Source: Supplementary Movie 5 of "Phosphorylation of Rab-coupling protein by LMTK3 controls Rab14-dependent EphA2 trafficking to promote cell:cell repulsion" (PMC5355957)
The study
The authors use cultured human cancer cell lines and a mouse model of pancreatic cancer to ask how the receptor tyrosine kinase EphA2 is moved through the endosomal system, whether Rab GTPases and their effector RCP (Rab-coupling protein) take part, and what this means for how cells behave when they touch and for tumour spread.

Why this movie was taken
It is the condition without hepatocyte growth factor (label "-HGF"), to be compared with a matching movie with HGF. H1299 human non-small cell lung cancer cells were transfected with GFP-tagged EphA2 (green, the receptor) and mCherry-tagged Rab14 (red, a small GTPase of the endosomal system) and filmed live 24 h later on glass-bottomed dishes by confocal microscopy. Yellow means green and red signal in the same pixels. Single merged panel, 20 frames. The recording is said to cover 2 min; the caption gives 2 s between frames but the methods give 6 s, which fits 20 frames better. No clock or scale bar is printed.

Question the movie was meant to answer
Without added HGF, where are EphA2 and Rab14 in the cell, how do they move over time, and how far do their signals overlap?

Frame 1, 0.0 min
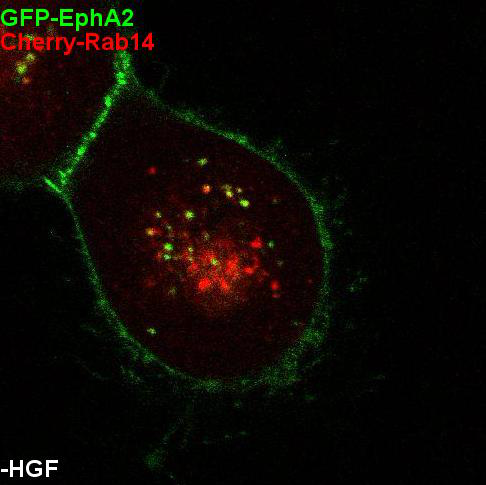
EphA2 is a receptor tyrosine kinase that binds ephrins on neighbouring cells, so its supply at the surface helps set how a cell responds to contact. In other work, EphA2 is internalised into endosomes and then either recycled or sent for degradation. Rab14, a small GTPase that recruits effectors such as RCP when GTP-bound, works between the Golgi/trans-Golgi network and endosomes. This movie asks how much EphA2 enters Rab14 compartments at baseline, without added HGF to activate the receptor c-Met.

At the start, this H1299 cell holds much of its EphA2 at the plasma membrane, including faint thin protrusions beyond the cell edge. EphA2 is strongest and beaded along the border with the neighbour. Two apposed membranes could account for the extra signal, since the neighbour also appears to express both proteins; the beads may be receptor clusters engaged by ephrin, but ephrin is not labelled.

Inside, Rab14 concentrates in a central cluster, probably Golgi or perinuclear recycling membranes, which contains little EphA2. Internal EphA2 sits in discrete puncta, mostly between that cluster and the contact-facing side. Several carry Rab14 too, others almost none, so overlap is partial: some EphA2 already reaches Rab14-positive endosomes without added HGF. One frame cannot show which way they travel.

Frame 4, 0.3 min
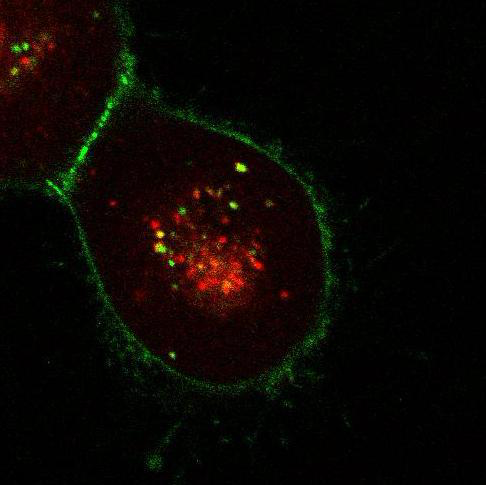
Over these 18 seconds the cell keeps its surface EphA2 pool nearly constant while its endosomes move in different directions, as expected of ongoing baseline trafficking rather than a coordinated response.

One endosome carrying both EphA2 and Rab14 moves step by step away from the contact, along the free side of the cell. It brightens on the way, by fusing with others or simply by entering the focal plane. A smaller mixed punctum tracks beneath the opposite membrane, then pauses close to it without visible fusion. These runs, among others that barely shift, suggest motor-driven transport with pauses, probably on microtubules, which are unlabelled.

Rab14 also moves without EphA2: one such vesicle appears well outside the central cluster, then drifts slightly back. Beside the cluster, EphA2-rich and Rab14-positive puncta now abut, which could be docking or chance proximity. Overlap therefore stays partial, and no net delivery to the contact is evident.

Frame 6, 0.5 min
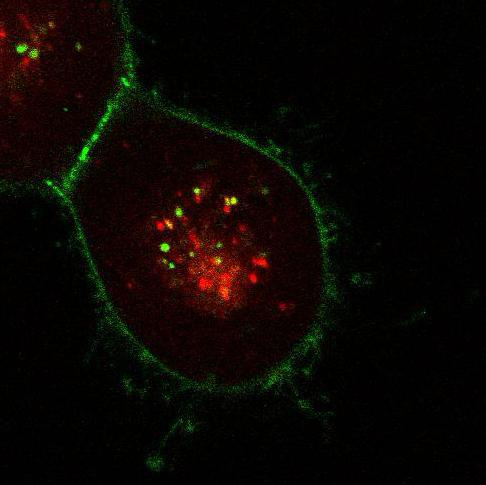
The cell continues baseline sorting: EphA2 carriers come and go within seconds while the central Rab14 cluster holds its place. Both peripheral EphA2/Rab14 endosomes followed earlier have vanished six seconds later. The one beneath the membrane leaves no lasting EphA2 patch there, so it may have fused and dispersed or simply left the optical section; the other may have moved inward or out of focus.

The abutting pair beside the cluster has come apart: its EphA2-rich punctum stays nearly still and bright while the adjoining Rab14 signal is lost, which argues against fusion. Elsewhere an EphA2-positive punctum closes on a Rab14 vesicle and ends beside it, and a second pair also draws together. Such brief contacts could allow cargo exchange, but none is seen to merge.

EphA2 still lines the surface and the contact. The long bulb-tipped protrusion persists as fainter processes around it change. Overlap remains partial, and these particular contacts are short-lived or newly formed.

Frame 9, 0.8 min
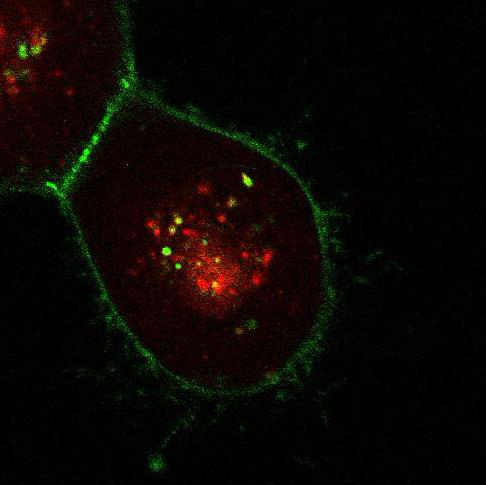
The cell keeps redistributing EphA2 among endosomes, and the Rab14 content of those carriers now changes within seconds. Near the contact-facing side of the cluster, an EphA2-rich punctum that had little Rab14 becomes mixed over about 12 seconds and stays so. It may be recruiting Rab14 or receiving Rab14 membrane, though a vesicle lying over it would look the same. Its brighter neighbour barely moves and stays almost free of Rab14, so the two EphA2 compartments mature differently or not in step.

Toward the free membrane, a bright mixed carrier comes into view beyond the former mixed pair, which has drawn into one dimmer spot. The carrier holds more EphA2 than that pair lost, so the pair cannot be its only source. It matches the peripheral endosome last seen at 0.3 min in content and lies close to where that one vanished, so a return to focus is more likely. It then steps back inward, elongated with Rab14 at one end, so this is not delivery to the surface.

Past the far side of the cluster, a faint mixed structure comes into view and resolves into an EphA2-rich and a Rab14-containing spot; this may be sorting by fission, or two vesicles separating. Inside the Rab14 cluster a small EphA2 focus lights up at 0.7 min and stays. Surface and contact EphA2 hold steady.

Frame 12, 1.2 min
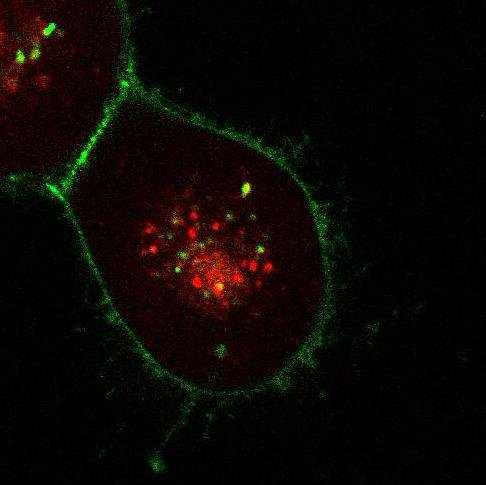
The cell keeps its EphA2 and Rab14 carriers partly uncoupled, with both proteins moving independently. A Rab14 vesicle with no detectable EphA2 appears just beneath the free membrane opposite the contact, edges closer for about six seconds, then disappears. It may have fused or left the optical section, but no EphA2 patch marks the site, so nothing here shows Rab14 delivering the receptor.

Past the far side of the cluster, the separated EphA2-rich spot moves outward and then sideways, still well short of the membrane, while its Rab14-containing companion fades, which fits sorting apart or two independent vesicles. On the contact-facing side, the brightest EphA2 punctum dims and appears to shift toward the cluster. The previously mixed punctum fades in place, losing both proteins' signals in proportion, as expected if it drifts out of focus.

Some overlap lasts: the large carrier near the free membrane keeps both proteins in roughly steady proportion with little movement, and the small EphA2 focus persists within the Rab14 cluster. In the neighbour, an elongated EphA2-rich compartment with little Rab14 appears, so the uncoupling is not peculiar to one cell. Surface and contact EphA2 show no net change.

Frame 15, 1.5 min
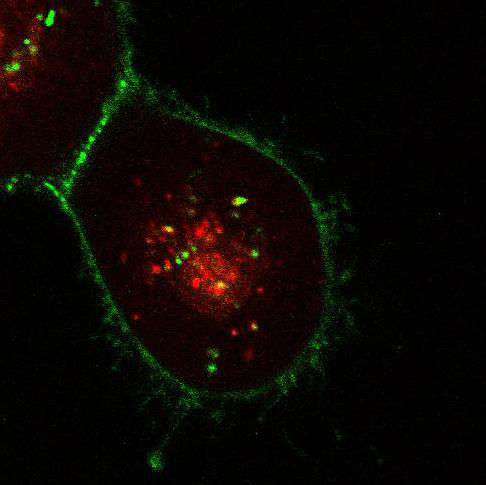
The cell now sends Rab14 membrane inward as well as outward, still without obvious EphA2. An elongated Rab14 carrier appears just beneath the membrane past the far side of the cluster and moves inward over six seconds, stretched roughly along its path as motor-pulled vesicles often are. By the end it has either rounded up further in or dimmed where it was, with a second vesicle appearing nearby.

The EphA2-rich structure in the same region spreads, resolves into two foci, then draws together as the outer focus brightens. Tubulation and fission could explain this, as could two endosomes shifting in focus. Close by, a faint spot brightens in EphA2 and Rab14 at once, so it more likely rose into focus than acquired Rab14. The mixed punctum toward the contact likewise regains both signals, still near balance.

Three EphA2-rich, Rab14-poor puncta line up in a short row at the cluster's contact-facing edge. The large mixed carrier steps toward the cluster, then pauses beside a smaller punctum without merging. At the cell margin, the base of the bulb-tipped protrusion widens into an EphA2-rich foot, by membrane gathering there or a change of focus. EphA2 at the surface and contact, and within the cluster, persists, so receptor is not relocated to the contact.

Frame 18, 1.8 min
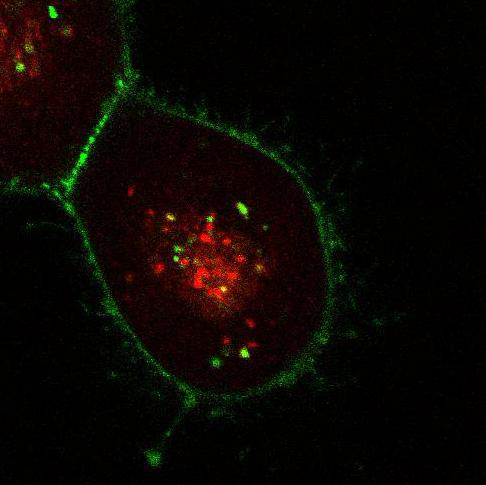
The cell brings EphA2 and Rab14 together at several separate endosomes while one large carrier starts to lose Rab14, again without moving receptor toward the contact. On the free side, an EphA2 punctum shifts a little along the cluster's edge, a Rab14 vesicle lies beside it, and six seconds later the spot is mixed and dimmer in EphA2. This could be Rab14 recruitment, fusion, or a vesicle overlying it.

Past the far side of the cluster, a second EphA2 punctum appears beside a Rab14 vesicle, then brightens and gains Rab14 while its older EphA2 neighbour dims. It may have budded from that neighbour or risen into focus. Another EphA2 punctum appears, pauses, then moves inward to abut Rab14 membranes at the cluster.

The large mixed carrier stretches and pivots with little travel, as a tethered, flexible endosome might. At the end of this interval its Rab14 signal falls by about a fifth while its EphA2 holds; simple defocus should dim both, so Rab14 may be leaving it. The contact-facing EphA2 pair stays side by side at nearly constant spacing without merging, so proximity alone does not mean fusion. Surface and contact EphA2 persist: without added HGF, overlap is continually remade but stays partial.

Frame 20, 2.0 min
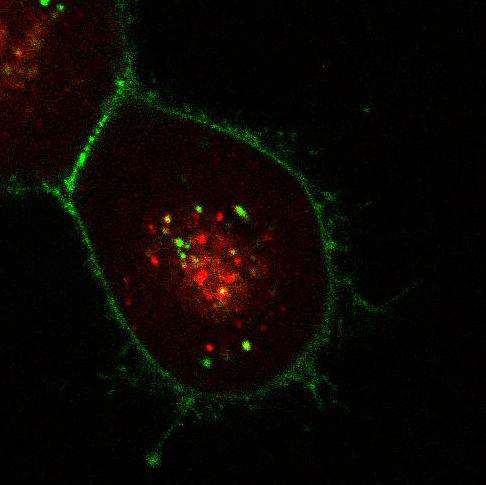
The cell ends the recording still sorting EphA2 into partly separate endosomes. At the contact-facing edge of the Rab14 cluster, its paired EphA2-rich puncta stay close and open slightly apart: one brightens, a smaller one brightens beside them, and most remain poor in Rab14. They may be tethered before fusion or tubules of one endosome, but stay resolvable.

Rab14 partners keep changing. The large carrier loses a further fifth of its Rab14 while keeping nearly all its EphA2, and a mixed punctum nearby keeps its Rab14, so this looks like selective loss from one endosome, though a vesicle leaving its side would look the same. On the free side, an EphA2 punctum touching Rab14 membrane slips away from it over 12 seconds. Past the far side of the cluster, one Rab14 vesicle fades beside the mixed punctum, while another moves up to the neighbouring EphA2 spot without overlapping it. That spot brightens then dims, probably through focus. The EphA2 focus inside the Rab14 cluster persists, so some receptor stays there for at least a minute.

Surface, contact and bulb-tipped protrusion remain. Over two minutes without added HGF, Rab14 meets EphA2 repeatedly, but no net delivery to the contact is visible; whether HGF changes this needs the matching movie.

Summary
EphA2 senses ephrins on neighbouring cells, so its balance between surface and endosomes helps set the response to contact. In other work, unliganded EphA2 recycles through perinuclear endosomes [PMC4560775] and Rab14 acts between Golgi and endosomes [PMC2989924] and at an intermediate recycling step [PMC3383995]. Throughout the 2 minutes, this H1299 cell kept EphA2 along its plasma membrane, protrusions and beaded contact with its neighbour, while Rab14 stayed concentrated in a central cluster, probably Golgi or recycling membranes. The contact carried about twice the EphA2 of free membrane, as two apposed membranes would. Between these pools, EphA2 puncta and Rab14 vesicles moved in short runs, paused, met and parted. Two mixed endosomes travelled at the periphery in the first 0.3 min and were gone by 0.4 min. A large mixed carrier of matching content, probably one of these back in focus, appeared near the free side at 0.7 min and remained to the end, stepping inward. One EphA2 punctum gained Rab14 around 0.7 min and was mixed whenever well in view afterwards. EphA2 and Rab14 separated and met again past the far side of the cluster from 0.8 to 2.0 min, while EphA2-rich puncta lined the cluster's contact-facing edge from 1.5 min. The cell behaved as if sorting at steady state, without net delivery to the surface.

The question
Without added HGF, EphA2 lies at the surface, at the contact and in internal puncta; Rab14 lies in the central cluster and scattered vesicles. Overlap is partial but not accidental: roughly 45% of bright EphA2 puncta carried clear Rab14 signal, against a few per cent at nearby control positions. The large Rab14 cluster holds little EphA2 beyond one small focus that persists from 0.7 min. Carriers move both inward and outward, with no net shift toward the contact. The movie answers location clearly, but movement and overlap only partly: six-second sampling of one optical section cannot confirm vesicle identity or fusion, and overexpressed tags may alter trafficking. In the matching +HGF movie, by the same measure, about 74% of bright EphA2 puncta carried Rab14 and its Rab14 cluster contained visibly more EphA2. That fits the idea that HGF brings EphA2 into Rab14 compartments, but it compares one cell with one other.

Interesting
First, one bright EphA2 bead about a third of the way along the contact stays nearly in place from 0.0 to 2.0 min, perhaps an ephrin-engaged, anchored cluster. I am fairly sure it persists, unsure why. Photobleaching recovery, ephrin blocking and phospho-EphA2 staining would test this.

Second, the large carrier loses about 40% of its Rab14 between 1.7 and 2.0 min while its EphA2 changes by less than a tenth. It may be shedding Rab14 as it matures, and simple defocus would have dimmed both; a Rab14 vesicle detaching from it or slight clipping of the brightest EphA2 signal remains possible. Confidence is moderate; fast simultaneous two-channel volumes with Rab5, Rab7 and Rab11 markers, plus GTP-locked Rab14, would help.

Third, the EphA2-bearing, bulb-tipped protrusion keeps its tip almost fixed while the nearby cell margin advances toward it, shortening the shaft by about a fifth, and an EphA2-rich foot forms at its base from about 1.5 min. A fixed tip suggests an attached filopodium, a retraction fibre or a migrasome-like structure. Persistence is clear; identity is a guess, and slow focus drift could contribute to the foot. Actin, adhesion and tetraspanin-4 markers, with longer imaging, would distinguish them.

